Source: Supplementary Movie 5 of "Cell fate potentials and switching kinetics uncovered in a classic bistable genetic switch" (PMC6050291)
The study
The authors put the λ switch, two mutually repressing transcription factors CI and Cro, into the E. coli chromosome and count newly made molecules of both proteins in the same living cells.

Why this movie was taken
It is an example of the time-lapse data from strain XF224, which carries temperature-sensitive CI857 and a mutated PR promoter that lowers Cro expression. Cells grow on an M9 agarose pad at 36.5 °C. Both reporters use the yellow fluorescent protein Venus (yellow) and are cut from CI or Cro during translation; position tells them apart. Tsr-Venus-Ub goes to the cell poles and reports CI857; LacI-Venus-Ub binds a plasmid at mid- or quarter-cell and reports Cro. Venus is bleached after each detection, so spots are molecules that became fluorescent since the previous frame. Cell bodies are grey. One frame every 5 min, printed clock 0 to 305 min; scale bar 3 µm. The description mentions two colonies, but the frames seen show one field with a single colony.

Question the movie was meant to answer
When and where in each cell do new reporter spots appear as the colony grows, and how does this vary over time and between cells?

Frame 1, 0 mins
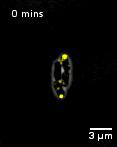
Two E. coli cells lie side by side, offset along their length, each carrying the λ switch in its chromosome. In λ, CI represses PR, the promoter that makes Cro, and at moderate levels stimulates its own promoter PRM, while Cro represses PRM, so each protein tends to shut off the other. In this strain 36.5 °C should leave CI857 only partly functional, and the mutated PR limits Cro, so neither repressor is expected to hold the switch firmly. Each CI857 or Cro is translated with a Venus reporter that is cut free: the Tsr version inserts in the membrane and gathers at poles, while the LacI version binds plasmid DNA inside the cell. Bleaching after each detection will turn later frames into a record of recent synthesis.

At the start, CI857 has been expressed in both cells, since one strong Tsr-Venus spot sits at an outer pole of each, at opposite ends of the pair. These spots may include reporter accumulated before imaging, so their brightness need not represent five minutes of production. Fainter interior spots, mostly in the lower cell, could be LacI-Venus reporting a little Cro, but they are too weak to assign confidently. The pair therefore looks CI-leaning, though one frame cannot show that this state is stable.

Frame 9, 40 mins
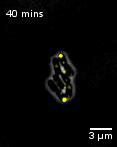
The cells keep growing and dividing while CI857 synthesis continues. The left cell, probably already constricted at the start, has split by about 15 min, and its lower daughter swings outward. The right cell bends at its middle around 20 to 25 min and separates into two. By 40 min the upper daughter of the left cell also appears divided, giving about five cells.

The strong Tsr-Venus spots return at the same two outer ends in every frame. After the first frame neither fades steadily, as unbleached leftovers should, so CI857 was probably still being made. These ends are probably old poles, where Tsr-Venus is known to recover fastest after bleaching (PMC5957405), so most other cells show little new reporter.

A spot recurs at the middle of the right cell from 5 to 25 min. It fits LacI-Venus and a small burst of Cro, although the cell later divides there. At 30 min that cell's lower daughter shows two small spots spaced along its length, which no longer form a pair at 35: a better candidate for a brief Cro burst. Pale patches in gaps between cells are optical contrast. No cell has clearly switched to Cro.

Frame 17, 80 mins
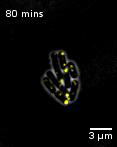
CI857 synthesis now appears patchier, with the strong signal no longer confined to the two outer poles as the colony grows to roughly eight cells. The lowermost pole keeps a strong Tsr-Venus spot. The topmost one drops to about half or less at 50 and 55 min, is fully bright again at 60, and is mostly weak from 65 apart from one brighter frame at 70. A rebound cannot come from reporter left over from before imaging, so production in that lineage is uneven.

Other cells make reporter intermittently. A spot at the inner end of a left-hand cell at 65 min is gone by 75 min, and one at the tip of the top-left cell at 70 and 75 min is gone by 80 min. Such disappearances suggest that bleaching works and that synthesis comes in small bursts, probably from rare mRNAs. Spots also mark cell ends inside the colony, notably just above the lowermost pole at 75 and 80 min, consistent with Tsr reaching newer poles.

The short right-hand cell shows off-pole spots from 70 min, possibly LacI-Venus reporting Cro. They are weak, and no lineage has clearly switched.

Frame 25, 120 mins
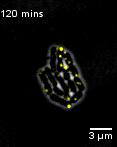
The switch now appears to be making both repressors in one lineage, while much of the colony, now roughly a dozen or more cells, makes little new reporter. In the right-hand cell of the top pair, Tsr-Venus keeps returning at the outer pole and is strong again by 115 to 120 min. From 90 min this cell also shows spots inside it in most frames, near the two quarter positions at 90, 115 and 120. These are the best candidates yet for LacI-Venus reporting Cro: in the paper's colony carrying only the LacI reporter, spots lie inside cells in this way, whereas Tsr-Venus alone sits at cell ends. In another two-colour circuit, CI857 at intermediate temperatures let single cells express from both PR and PRM (PMC9295150), so co-expression is plausible.

The short right-hand cell carries one spot toward each end from 85 to 100 min, strongest at 95, which could be Tsr at both poles or LacI near the quarters. The top cell's left neighbour lights at 95 to 100 and again at 110, and an outer-left pole at 95 and again at 110, so both flicker. The lowermost pole dips at 85 min but recovers, supporting continuing CI857 synthesis there. No lineage has clearly become Cro-only.

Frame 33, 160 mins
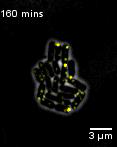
CI857 production is now sustained in a few lineages while most of the colony, roughly twenty cells by 160 min, makes little of either repressor. Strong Tsr-Venus returns frame after frame at the topmost and lowermost poles, and also at two newer sites: the junction midway down the right-hand column and the inner end of the short cell beside it. In the paper's colony with the Tsr reporter alone, some inner cell ends also light repeatedly, so continued synthesis delivered to a maturing pole fits.

The top cell's quarter-position spots nearly vanish by 125 min, so that co-expression was a burst. The brightest inner spot at 120 min probably belonged to the neighbour's end. A short cell below flashes near its middle at 155 min and is dark by 160, plausibly a LacI-Venus burst from the weakened PR.

The right-hand column is steadier. From 150 min a second spot recurs in each frame a little under 1 µm above the bright junction, on the axis of the upper cell rather than at its end. LacI-Venus on a plasmid would fit, so this lineage may be making Cro alongside CI857. A Tsr cluster in the side wall is the main alternative, since such clusters can stay put for long periods (PMC6202326).

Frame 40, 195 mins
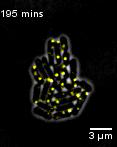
Synthesis of the switch proteins has spread from a few lineages to much of the colony, which now holds roughly 25 to 30 cells. Distinct spots rise from about 5 to 10 per frame to around 20 while the colony's area grows only about 30%, so growth alone cannot explain the increase, although better focus could contribute.

CI857 accounts for part of it: Tsr-Venus persists at the lowermost pole and at the inner end of the short right-hand cell, and from 180 min strong signal also recurs at the far-left cell's lower end, at clustered cell ends in the left-centre and at the right corner. The upper-left flank, nearly silent until 190 min, shows a bright outer spot by 195, suggesting a fresh burst.

Cro is a serious candidate for another part. The right-hand column carries spaced spots in every frame from 165 to 190 min, roughly 1 µm apart along the cells' axis. The one above the junction has now returned for about 45 min, too long for a single short burst. The arrangement resembles LacI-Venus on plasmids more than Tsr, which sits at cell ends when expressed alone, so CI857 and Cro may be made together here. Similar spots inside short central cells appear by 195. Crowding obscures many boundaries, and no Cro-only lineage is evident.

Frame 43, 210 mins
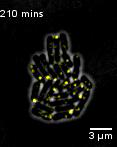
CI857 synthesis continues at a handful of poles, while much of the wider activity proves short-lived. Tsr-Venus returns in every frame at the middle tip of the top group, the left-centre cluster of cell ends and the right corner. The pole near the lower-right edge dips at 205 min and recovers, and the far-left cell's lower end strengthens. Their recurrence despite bleaching fits ongoing production collected at established poles.

Elsewhere, reporter comes and goes within one to three frames. Spots in the lower centre are gone by 200 min, the upper-left flank fades after 200, and the right-hand finger lights its tip mainly at 205. Inner ends of the top cells dim together by 210; such synchrony could be slight defocus rather than coordinated silencing. The spread noted at 195 min therefore looks partly like a transient.

Several central spots behave differently, returning through 200 and 205 min before weakening at 210. They may lie inside short cells rather than at their ends. The paper's LacI-only colony also lights the same interior sites repeatedly, so recurrence here could report Cro as well as CI857. The bottom-left cell shows spots off its poles from 200 min, weaker by 210, possibly a small Cro burst. No lineage has clearly become Cro-only.

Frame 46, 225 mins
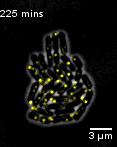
CI857 synthesis continues at the established poles and now appears in more cells across the colony's middle, which probably holds 35 to 40 cells. Tsr-Venus returns each frame at the left-centre cell ends, the right corner and the lower end of the far-left cell, where an adjoining cell end joins in from 215 min. The upper-left flank, which had faded, is strong at its outer pole from 215 min, so that silence was another lull. Conversely, the top group's middle tip peaks at 215, nearly vanishes at 220 and partly returns, while the lower-right pole weakens by 225.

Many central spots sharpen at 225 min, so better focus may exaggerate the spread. The right-hand finger appears to divide by then, with a spot near its outer tip.

Along the bottom edge, three spaced spots appear at 225 after near-darkness at 220. They could be LacI-Venus reporting a Cro burst, or Tsr at the poles of short cells; no lasting flip to Cro is evident.

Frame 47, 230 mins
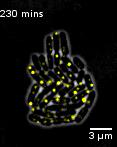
CI857 synthesis continues at the colony's established poles, and the activity in its middle mostly carries over, so the spread seen at 225 min was not just one well-focused frame. Tsr-Venus returns at the left-centre cell ends, the lower end of the far-left cell and the top group's middle tip. At the right corner the inner spot becomes one of the colony's strongest while its outer neighbour nearly disappears, suggesting that adjoining cells produce reporter independently. The lower-right pole also recovers, so its weakening was another lull.

The three spaced spots along the bottom edge largely fade, as does the one near the right-hand finger's tip. Such short pulses fit bursts from rare mRNAs, but do not settle whether the bottom cells made Cro or CI857. On the upper-left flank, a second strong spot joins the outer pole; it could be LacI-Venus reporting Cro, or Tsr at a neighbour's pole. No lineage clearly flips.

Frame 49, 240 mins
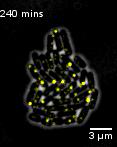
CI857 synthesis is holding in a subset of lineages while neighbouring cells fall quiet, so the colony's activity is now more concentrated. Tsr-Venus returns at both 235 and 240 min along the left-centre row of cell ends, at the right corner and at the far-left cell's lower end, and the topmost tip strengthens. Just below the top group, spots fade until several cells are nearly dark, even though the adjacent row stays bright and sharp, so defocus alone is an unlikely explanation. Low production between bursts probably accounts for the lull. The upper-left flank also weakens by 240, as does the lower-right pole.

The left and middle top cells appear to have divided. A strong spot near the middle cell's division site vanished by 235, too briefly to tell new-pole Tsr from LacI-Venus.

Along the bottom edge, one spot appears at 235 and persists, and another brightens at 240. Both lie near mid-cell, making them plausible Cro bursts, while the bottom-left cell is almost dark. No lasting switch is evident.

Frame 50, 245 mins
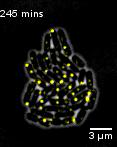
Reporter synthesis picks up again in cells that had just gone quiet, while CI857 output holds at the established poles. Tsr-Venus returns at the topmost tip, along the left-centre row of cell ends and at the far-left cell's lower end. At the right corner the inner spot stays strong, and an adjoining end that was already active at 240 min brightens beside it. The upper-left flank's outer pole also recovers, and the spot inside that cell returns more strongly. Below the top group, several nearly dark cells regain small spots and a strong one appears just above the row, so the lull at 240 min was a gap between bursts, although sharper focus may reveal some of the weaker ones.

The right-hand top cell shows a distinct spot inside its lower half, well short of the pole, which makes it a good candidate for LacI-Venus reporting Cro. Along the bottom edge, the mid-cell spot on the right fades as signal strengthens at a nearby cell junction, while the left one strengthens over three frames and could equally be Tsr at a division site. No lineage has clearly switched to Cro.

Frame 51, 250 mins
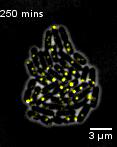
CI857 synthesis persists in the same lineages, with Tsr-Venus returning at the topmost tip, along the central row of cell ends and at the far-left cell's lower end, where the adjoining end lights up again. At the right corner the adjoining end goes nearly dark while the inner spot remains, though more diffuse. The adjoining end had fired in each of the previous frames from 230 min, so about 20 min of output stops within five. This again looks like neighbouring cells bursting independently.

In the right-hand top cell, the inner spot I favoured as Cro has dimmed and a stronger one has appeared nearer its lower pole. A brief LacI-Venus pulse followed by CI857 reporter at the pole would fit, but so would LacI-Venus on different plasmids, so mixed expression is unproven.

The upper-left flank weakens again, whereas the left top cell's inner end brightens. Along the bottom edge, the left mid-cell spot finally fades and the one on the right strengthens, favouring short pulses over a lasting switch to Cro.

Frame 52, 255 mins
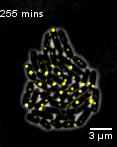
CI857 synthesis holds in the established lineages while another round of bursts lights up the upper middle of the colony. Tsr-Venus returns at the topmost tip, along the central row of cell ends and at the far-left cell's lower end, whose adjoining end dims. Several cells below the top group brighten, so their earlier quiet again looks like a gap between bursts. Nearby, two strong central spots weaken; with gains and losses side by side, a focus change is an unlikely full explanation. The right corner's outer neighbour also recovers.

On the upper-left flank, the outer pole and a spot well inside the cell strengthen together. This could be mixed CI857 and Cro expression, though the inner spot could be Tsr at a forming division site. The right-hand finger shows two small spots away from its ends, a reasonable but weak LacI-Venus candidate for Cro. In the right-hand top cell, which now looks constricted or divided, the lower-pole signal fades and a single inner spot remains. Bottom-edge signals also weaken, so no lasting Cro state is evident.

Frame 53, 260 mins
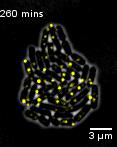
CI857 synthesis becomes uneven along the central row of cell ends, one of the colony's most dependable sites, while short bursts start and stop in adjoining cells. The row's left end stays bright, but the one next to it loses about half its signal and the third also weakens. Tsr-Venus returns at the topmost tip, the far-left cell's lower end and the right corner's inner spot, although its outer neighbour dims again. Just below the top group, two recently bright ends go dark or nearly so, while another toward the right flank strengthens. In the lower right, a weak cell end brightens as a strong one beside it fades. Such opposite changes within a few micrometres fit independent bursts better than a focus shift.

The right-hand top cell's inner spot has vanished, so the possible Cro signal there lasted only a few frames. The left top cell now shows two small spots away from its ends, plausibly LacI-Venus reporting a little Cro, though Tsr at a division site remains possible. On the upper-left flank, both spots persist, the inner one clearly inside the cell body about 1 µm from the pole, keeping mixed expression possible but unproven. No lineage shows a lasting switch to Cro.

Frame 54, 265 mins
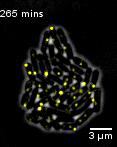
CI857 synthesis drops at several established sites together, showing that even these poles are fed by uneven bursts. The clearest loss is along the central row: its left end, bright at 260 min, falls to about a fifth, and its neighbour goes nearly dark. Tsr-Venus also weakens at the far-left cell's lower end and the right corner, where the outer neighbour's spot disappears, and two strong spots in the upper right of the colony's centre fade. The topmost tip stays strong, as does a spot in the lower centre. A cell end below the top group brightens, as does one in the lower left, so a uniform focus change would not explain the pattern.

Possible Cro pulses appear elsewhere. The long cell on the lower-right edge now has two spots spaced inside it, and a short cell in the upper centre has one near its middle; both fit LacI-Venus on plasmids, although the spots are pale and partly optical contrast may contribute. The left top cell keeps only one of its two inner spots. The upper-left flank retains its pair, the inner spot now strong for a third frame, and a neighbour lights up beside it. Mixed CI857 and Cro expression there is gaining support but is not proven. No Cro-only state is evident.

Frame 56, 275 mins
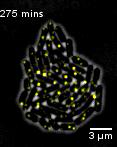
CI857 output drops at one of the colony's most dependable poles while bursts resume elsewhere. The topmost tip loses its strong Tsr-Venus within the five minutes to 270 min and stays weak at 275, so this lineage is not expressing at a constant rate. A bright spot vanishing that fast also shows that little reporter survives bleaching from one frame to the next. The upper-left flank also fades, its inner spot before its outer pole. Meanwhile the central row recovers, its left end returning to full brightness at 270 after one dim frame, as do the far-left cell's lower end and a junction near the right corner. A pair of spots in the upper right of the colony's centre appears at 270 and persists. These opposing changes again suggest cells bursting independently.

As the tip dims, several spots appear inside the top group at 275 min. They could be LacI-Venus reporting Cro as CI857 repression slackens, but recent divisions make Tsr at new poles equally possible. The long lower-right cell regains two inner spots, now close together, which could be Cro pulses or a division site. One or two frames cannot establish a switch to Cro.

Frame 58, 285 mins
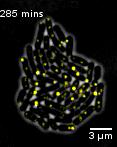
Synthesis shifts among lineages again, while the dimmed topmost cell becomes a good candidate for some Cro expression. Tsr-Venus at its tip recovers only modestly at 280 min and is weak at 285, but this cell shows a bright interior spot at 280, then small spots spaced along its length. LacI-Venus on plasmids would fit, perhaps as CI857 repression slackens; a forming division site could also collect Tsr. Most inner spots in its left neighbour fade, so any Cro pulse there was brief.

The pair of spots in the upper right of the colony's centre returns for a fourth frame and strengthens. The two lie about 0.8 µm apart among packed short cells, so they could be Tsr at adjoining ends or LacI-Venus inside a cell; their persistence does not decide, because both reporters return at the same sites when expressed alone. CI857 output probably continues at the junction near the right corner. The upper-left flank's outer pole fires again at 285, whereas the far-left cell's usually dependable lower end goes nearly dark. A strong spot at the bottom-left cell's inner end lasts only one frame. These opposing changes favour independent bursts; no lasting switch to Cro is evident.

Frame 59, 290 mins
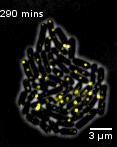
Reporter output moves between lineages again, with bursts gathering in the colony's lower centre while the pair of spots in the upper right of centre fades sharply. The strongest new burst near the top is a bright double spot where the lower end of the right-hand top cell meets its neighbours; only small spots were there at 285 min. Tsr reaching adjoining poles is the likeliest reading, hence CI857. Tsr-Venus holds at the junction near the right corner and strengthens at the lowest of the left-centre cell ends. One strong central spot gains a close neighbour, and a previously faint cell below it becomes bright. The diffuse signal around them could come from cells slightly out of focus in the crowded centre. The bottom-edge spots almost disappear, and the long lower-right cell loses both inner spots, so any Cro pulse there was short.

The topmost cell's tip brightens while most of its interior spots vanish, leaving one below the tip. This fits renewed CI857 synthesis after, at most, a brief Cro pulse. On the right shoulder, a faint spot well inside one cell strengthens near its quarter position, now a good LacI-Venus candidate. No lineage has clearly switched to Cro.

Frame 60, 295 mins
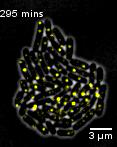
CI857 synthesis persists in its core lineages while two outer cells become stronger candidates for Cro expression. Tsr-Venus returns at the lowest left-centre cell end and at the junction near the right corner, and the far-left cell's lower end recovers from its lull. The bright double spot by the right-hand top cell has shrunk to a weaker signal, so most of it was a one-frame burst. Diffuse central signal sharpens into distinct spots, supporting the out-of-focus reading, so brightening there need not mean a new burst. Nearby ends still dim, including the next left-centre end and one in the lower centre.

The topmost cell loses its tip signal and keeps one interior spot, so its renewed CI857 output was brief. Its nearly dark left neighbour now has one spot near the outer pole and another well inside, consistent with CI857 and Cro made together. On the upper-left flank the outer pole fades as a strong spot returns well inside the cell, where one was last bright at 265 min. This looks like a second Cro pulse in the same place during low CI857 output, though Tsr at a forming division site remains possible. One frame cannot establish a flip.

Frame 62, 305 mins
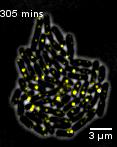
CI857 synthesis ends the movie as it has run throughout, sustained at a few poles and intermittent elsewhere. Tsr-Venus returns in both frames at the lowest left-centre cell end, and the next end above it strengthens. The junction near the right corner persists but weakens by 305 min, as does a bright end just inside it, and the far-left cell's lower end goes dark again.

Cro candidates split. The top-left cell's two spots fade, so any mixed expression was brief, and the right-shoulder spots disappear by 305. In contrast, the short cell just below the top-left cell brightens at 300 and keeps its interior spot. The upper-left flank's interior spot has now returned in three frames running, and its outer pole is weak by 305, so this cell is the best candidate for Cro made with little CI857. Tsr at a division site is possible, but the Tsr-only colony shows no such isolated spots inside cells in the frames compared. The bottom-edge cell goes from scattered spots at 300 to a bright pair near its right end, a burst of uncertain identity.

Over 305 minutes no lineage clearly settles into Cro alone. Possible Cro signals range from single-frame flashes to sites that recur for half an hour or more, so they are not all short pulses.

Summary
CI857 and Cro repress each other. In this strain CI857 is heat-weakened and Cro's promoter is crippled, so neither should hold the switch firmly. Because Venus is bleached after detection, each frame mainly reports recent synthesis. At 0 min, two cells each carry strong Tsr-Venus at an outer pole, so both had expressed CI857. They grow to about eight cells by 80 min, twenty by 160 and 35 to 40 by 225; the colony's area doubles in roughly 65 to 80 min over this time and in about 100 min after 225. CI857 reporter first recurs at the two outer poles, becomes patchy from about 50 min, and is sustained in a few lineages by 160. From 180 to 195 min spots appear across much of the colony, partly transiently. Afterwards some poles fire repeatedly while others flicker, and even dependable ones lapse, as along the central row at 260 to 265 min and the topmost tip by 270. Possible Cro signals range from single flashes to interior sites recurring for over half an hour, but no lineage visibly settles into Cro alone.

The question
The movie answers this partly. Timing and variation are clear: synthesis is intermittent, with many spots lasting one to three frames, yet about two-thirds or more of the bright ones are followed by a spot at nearly the same place five minutes later. Neighbours change in opposite directions, as at 260 min, which a simple focus shift does not explain. Location is better resolved when the paper's single-reporter colonies are compared. Tsr-Venus alone sits at cell ends, including inner ends, whereas LacI-Venus alone lies inside cells and often relights the same site. Spots at exposed outer poles are therefore confidently CI857. Spots well inside a visible cell, as at 90 to 120 min and on the upper-left flank, are good Cro candidates, though a Tsr cluster in the side wall is possible (PMC6202326). Recurrence alone does not tell the two apart. Crowding after about 195 min prevents reliable cell-by-cell assignment, and molecule numbers cannot be read here.

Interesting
First, the two earliest outer poles, probably old poles, dominate until about 45 min, and the lowermost stays strong to about 190. This could be inherited high CI857 expression, or Tsr preferring mature clusters: old poles recover Tsr-Venus faster after bleaching in other work (PMC5957405). I favour a contribution from Tsr and am moderately sure of the pattern. Lineage tracking with a CI857 reporter that does not favour poles would separate these.

Second, activity broadens between 160 and 195 min: spots per frame rise from about 5 to 10 to around 20 while area grows about 30%. CI857 or Cro output may have changed with temperature or colony physiology, but confidence is low because focus and crowding could contribute. Counting spots per cell in z-stacks, beside a constitutive promoter driving the same reporter, would test it.

Third, some cells may make both repressors: the top-pair cell at 90 to 120 min, the right-hand column at about 150 to 195, and the upper-left flank at 230 to 265, with its interior spot returning at 295 to 305. The last two recur for too long to be one brief burst, suggesting a mixed state rather than two exclusive ones. A CI857 circuit elsewhere also co-expressed from PR and PRM at intermediate temperature (PMC9295150). Confidence is moderate; separate fluorophores for CI857 and Cro, with a membrane marker, would resolve it.

